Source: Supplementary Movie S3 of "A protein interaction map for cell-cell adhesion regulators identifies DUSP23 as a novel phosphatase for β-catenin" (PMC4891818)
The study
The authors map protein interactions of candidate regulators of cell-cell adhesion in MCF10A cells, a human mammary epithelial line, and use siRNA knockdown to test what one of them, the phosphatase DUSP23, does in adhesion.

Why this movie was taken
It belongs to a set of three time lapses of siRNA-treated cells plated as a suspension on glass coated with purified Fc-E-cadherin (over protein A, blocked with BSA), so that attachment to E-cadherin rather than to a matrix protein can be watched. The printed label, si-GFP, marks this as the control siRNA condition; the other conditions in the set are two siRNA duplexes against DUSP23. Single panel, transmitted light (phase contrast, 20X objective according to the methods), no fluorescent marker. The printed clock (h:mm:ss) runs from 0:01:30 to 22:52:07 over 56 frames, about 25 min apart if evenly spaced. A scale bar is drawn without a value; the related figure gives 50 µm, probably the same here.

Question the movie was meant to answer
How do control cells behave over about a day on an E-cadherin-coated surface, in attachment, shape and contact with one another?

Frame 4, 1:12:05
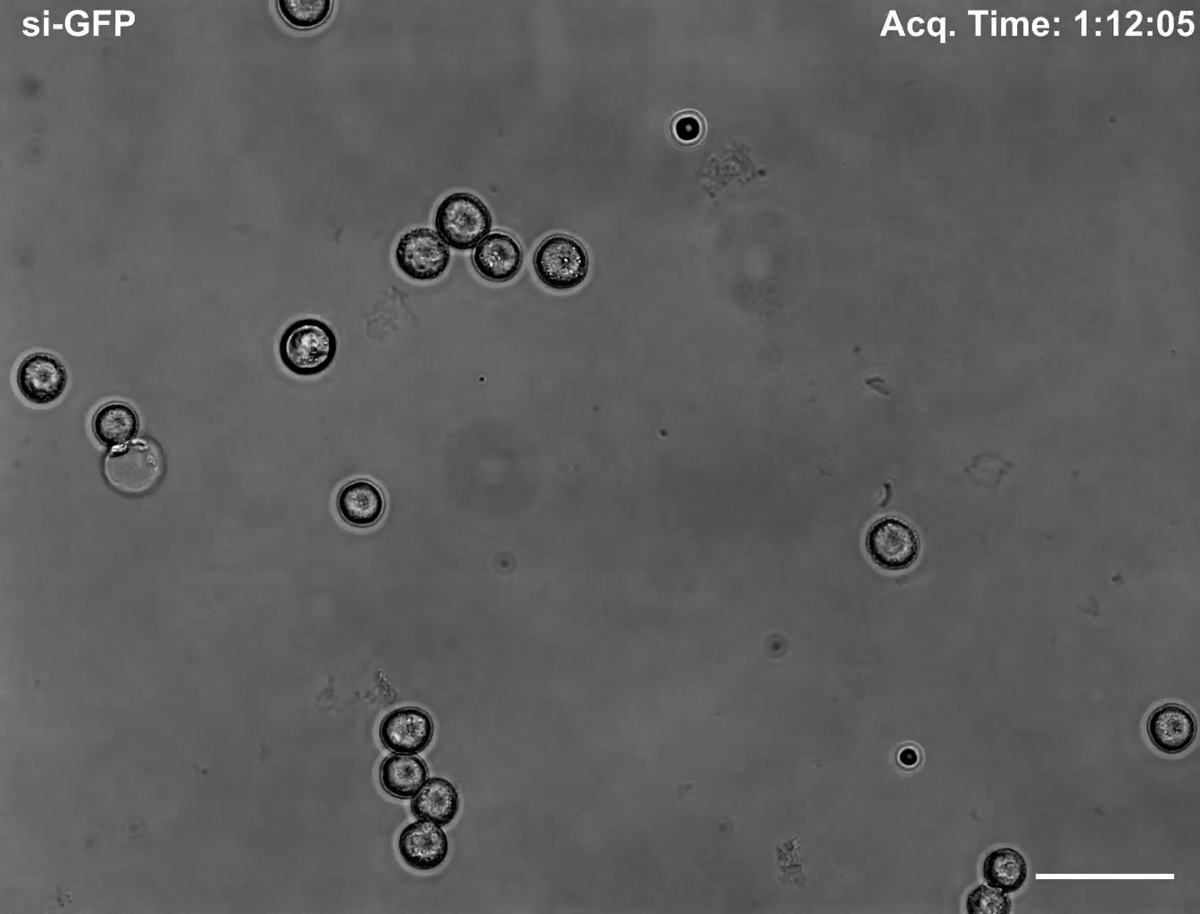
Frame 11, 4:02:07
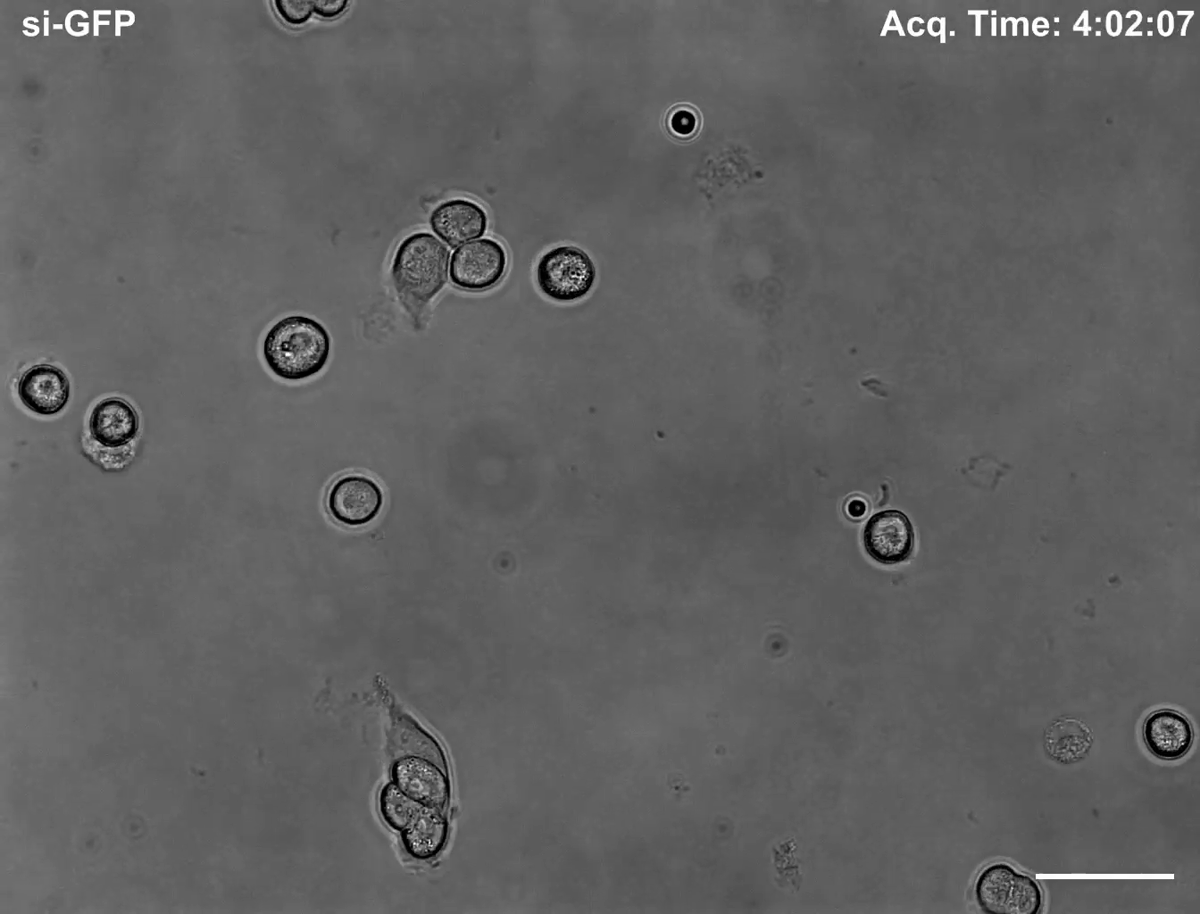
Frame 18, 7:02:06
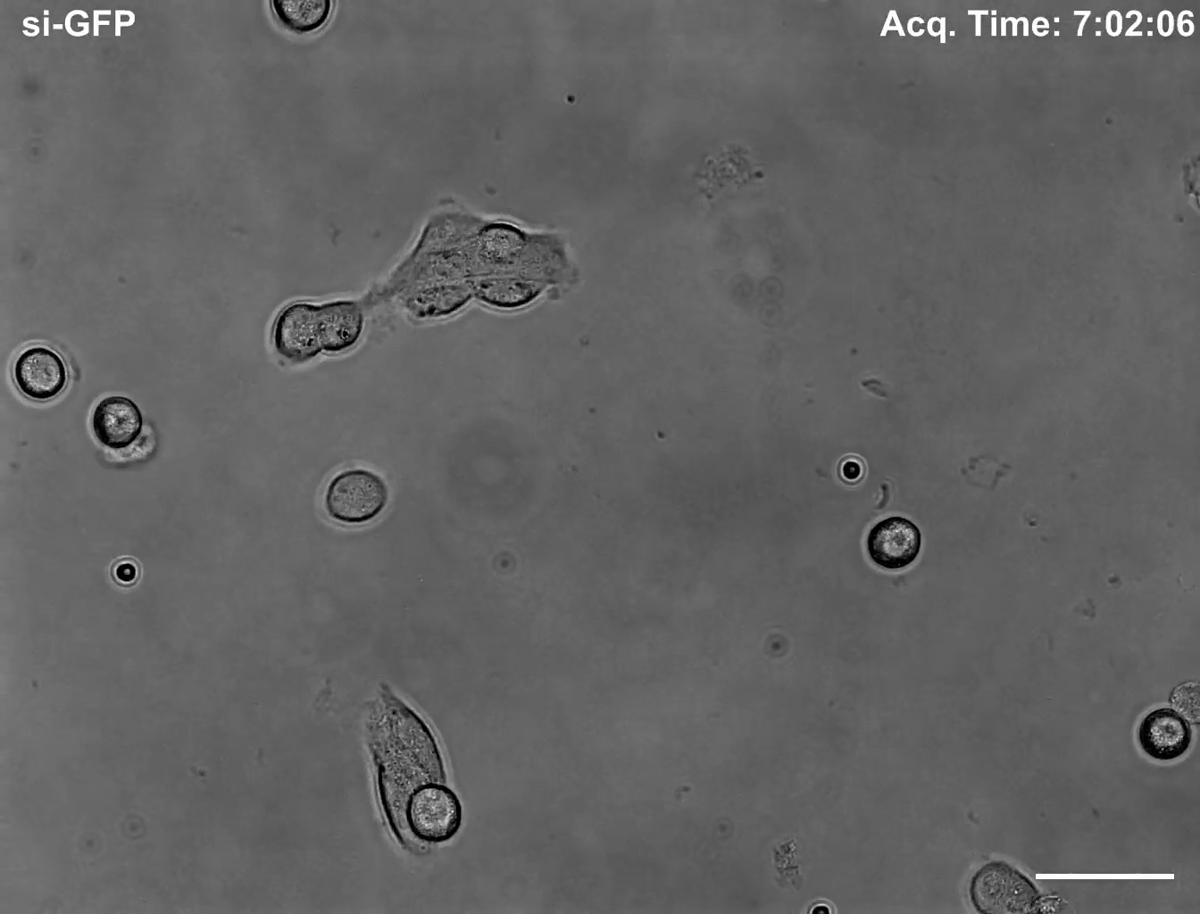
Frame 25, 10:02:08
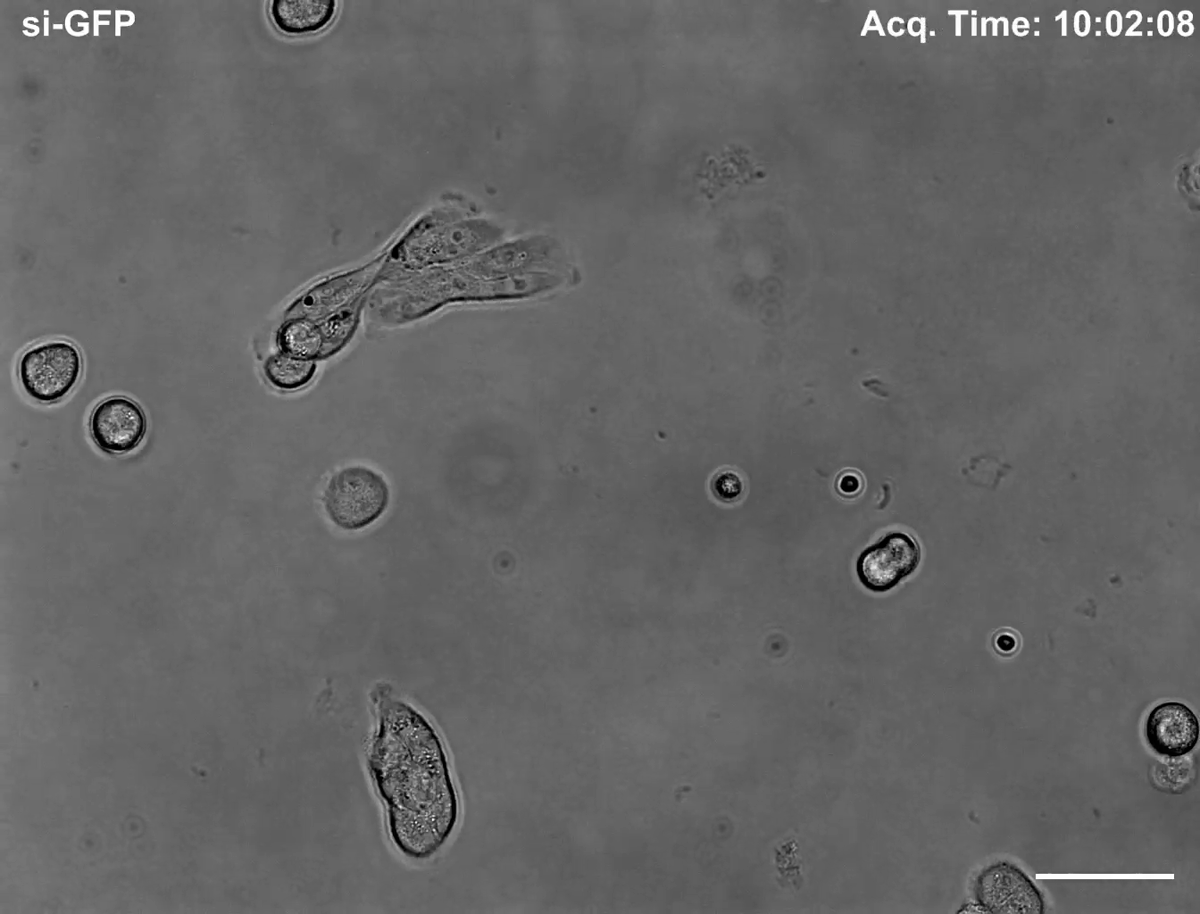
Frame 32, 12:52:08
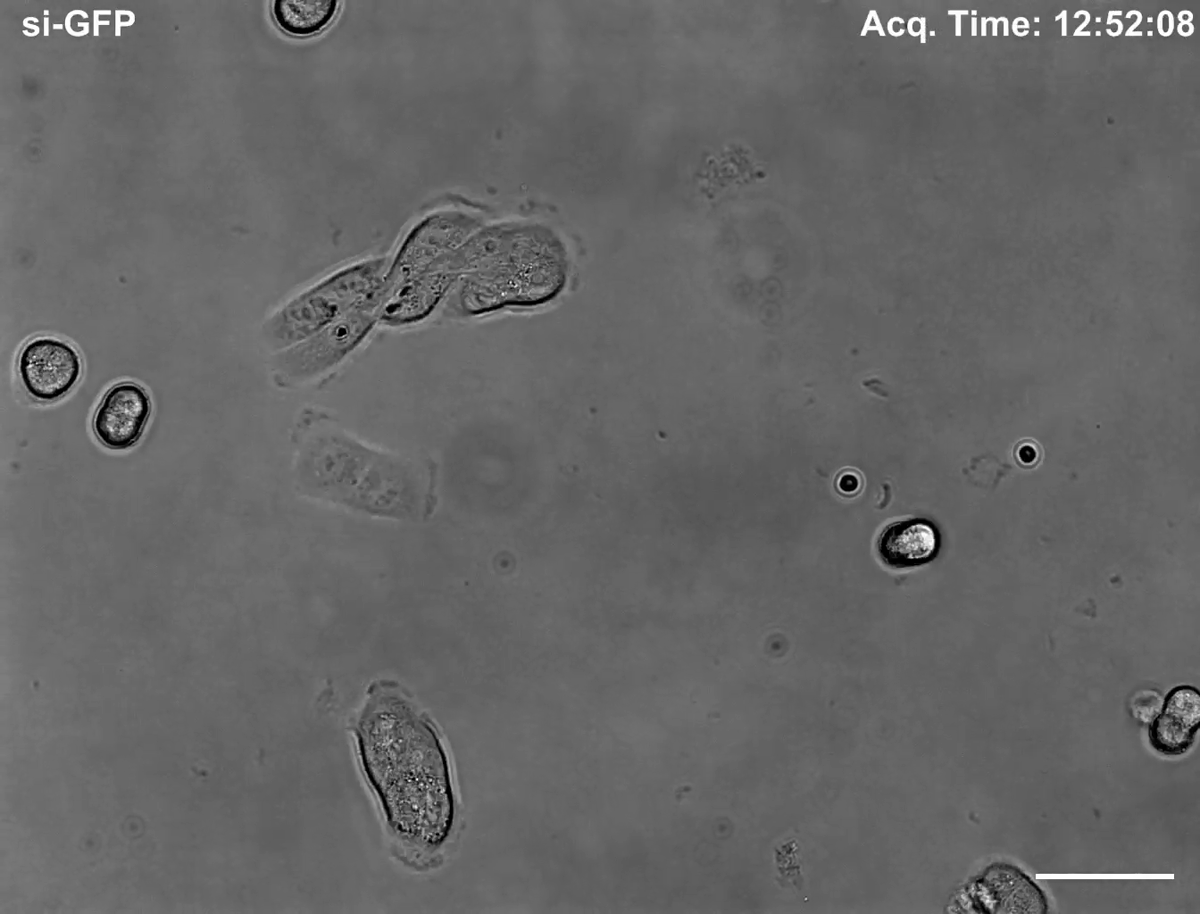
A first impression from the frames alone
A lone cell changes from slow, even flattening to fast, polarised spreading across one mitosis. Seen: from 2:52 to 10:22 the cell widens slowly as a near-circular disc. It rounds by 10:42, and two flat cells occupy the place by 11:42. By 12:52 the pair is much thinner and longer than the mother ever was, with ruffled lamellae at opposite ends. The daughters therefore exceed the mother's spread state rather than only regaining it. Established: daughters can re-spread along adhesions and retraction fibres kept through mitosis. Inference: division may coincide with a change of mode, perhaps from cadherin grip to integrin grip on matrix deposited during the preceding hours, or the new sister contact may supply the missing signal. This is one lineage, and singles that divided as spheres did not spread, so mitosis alone is not the switch.

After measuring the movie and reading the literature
Thin spreading after one division, not division-specific
On an E-cadherin surface one slowly flattening cell divided and its daughters spread thinly within two hours, but this followed only one of eight lone divisions examined, and at least one lone cell spread without dividing, so division is not shown to be the trigger.

The decisive test cannot be run here: no undivided, flattened lone control cell was found for comparison, and nothing marks integrin, cadherin or matrix. What follows is limited accordingly.

The event is real, in one lineage. A lone control cell flattened slowly for over seven hours as a near-circular disc, from 234 to 393 µm², rounded at 10:42, and divided. Within 100 minutes of the daughters appearing they covered about 1400 µm² as a thin, elongated pair with lamellae at opposite ends, each about 1.8 times the mother's area. A single mask applied before and after, though it includes the phase halo, also doubles and elongates.

The inference that division changed the mode of spreading is not supported. Thin spreading followed 1 of 8 closely viewed lone divisions. Of the other seven, six daughter pairs stayed rounded or ovoid to the end and one stayed thick until it met a cluster. Those pairs also weaken sister contact as a complete explanation. Nor is division necessary, at least in the knockdown and in contact. In the dup. 1 movie a lone cell stayed near 280 µm² until about 9 h, then thinned, ruffled and reached about 800 µm² by 15 h, as one cell throughout. A second cell there, touching another, thinned undivided. In the control movie clustered cells flattened before any division was seen. The mother had put out a small ruffle before rounding, a hint that its lag was ending anyway.

Three results go the other way. Of three lone, undivided, partly flattened knockdown cells, only one spread. It did so at about 85 µm²/h against about 290 per daughter. And most of the dividers that failed had not visibly flattened first, so they do not test a primed cell. Mitosis could still hasten spreading in a primed cell; one lineage cannot decide this.

I favour, at about 65%, a variable lag followed by lamellipodial spreading, with ordinary post-mitotic re-spreading on top. Daughters spreading after mitosis is established, as is cell-to-cell variation in spreading. What ends the lag is inference: the light BSA block and serum leave integrin adhesion possible.

The paper uses the movie to show that control cells spread. Figure 5a includes the 12:02 frame but does not mark the pair. I found no direct report of the mother-daughter comparison, which may reflect a limited search.

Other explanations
1. Mitosis speeds or completes the switch in a cell already primed by flattening (about 20%). For: 1 of 1 flattened lone divider spread; only 1 of 3 flattened lone undivided cells did, and more slowly. Against: n = 1, mixed siRNA conditions, and one primed cell did switch undivided.
2. New sister contact is the missing signal (about 20% as a contributor, overlapping 1). For: clusters spread first; spreading sometimes follows contact. Against: 6 of 8 sister pairs remained rounded despite contact; one lone cell spread before touching any neighbour.
3. Change from cadherin grip to integrin grip on deposited matrix: untested, phase contrast cannot tell. The thin BSA block (0.5 µg/ml, 30 min) and high-serum quench make non-cadherin adhesion possible, with or without mitosis.
4. Second cell landing, drift or focus (below 3%): rounding followed by two half-size daughters in place is a division; neighbouring debris stays sharp and fixed.

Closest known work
Nearest, PMC10104879 (opened, passages): mitotic cells cannot reinforce new integrin adhesions and do not spread; after division daughters reassemble cell-cell and cell-matrix adhesions, spread and repolarise. Same: round at mitosis, spread after. Left as new: only that here, on an E-cadherin coat, one daughter pair exceeded its mother's spread area.
PMC6310885 (opened, passages): spreading is non-linear, isotropic or anisotropic, with large variation between cells. Differs: fibroblasts and cancer cells, minutes not hours, no mitosis in the passages read.
PMC4320234 (opened, passages): lone mouse ES cells divide on E-cad-Fc; cell-cycle times only.
PMC9106588 (abstract only): loss of focal adhesions at mitotic entry.
PMC3055898 (abstract only): de novo cadherin adhesion separated from spreading and integrin adhesion in MDCK; does not address division.

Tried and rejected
Automatic texture and dark-ring masks on thin cells leaked or broke up, replaced by hand outlines. The halo-inclusive mask overstates round cells and takes in the neighbouring cluster from about frame 36, so it was used only to frame 33. Drift estimates from a mostly empty region were not usable. Reading the pair at dup. 1 frame 43 as a division of the spread cell: judged unlikely, because the round neighbour vanishes at that frame and 20 min separates two flat interphase-looking states. Searches for mother-daughter spreading comparisons and for cadherin-to-integrin switching on cadherin-Fc found nothing direct.

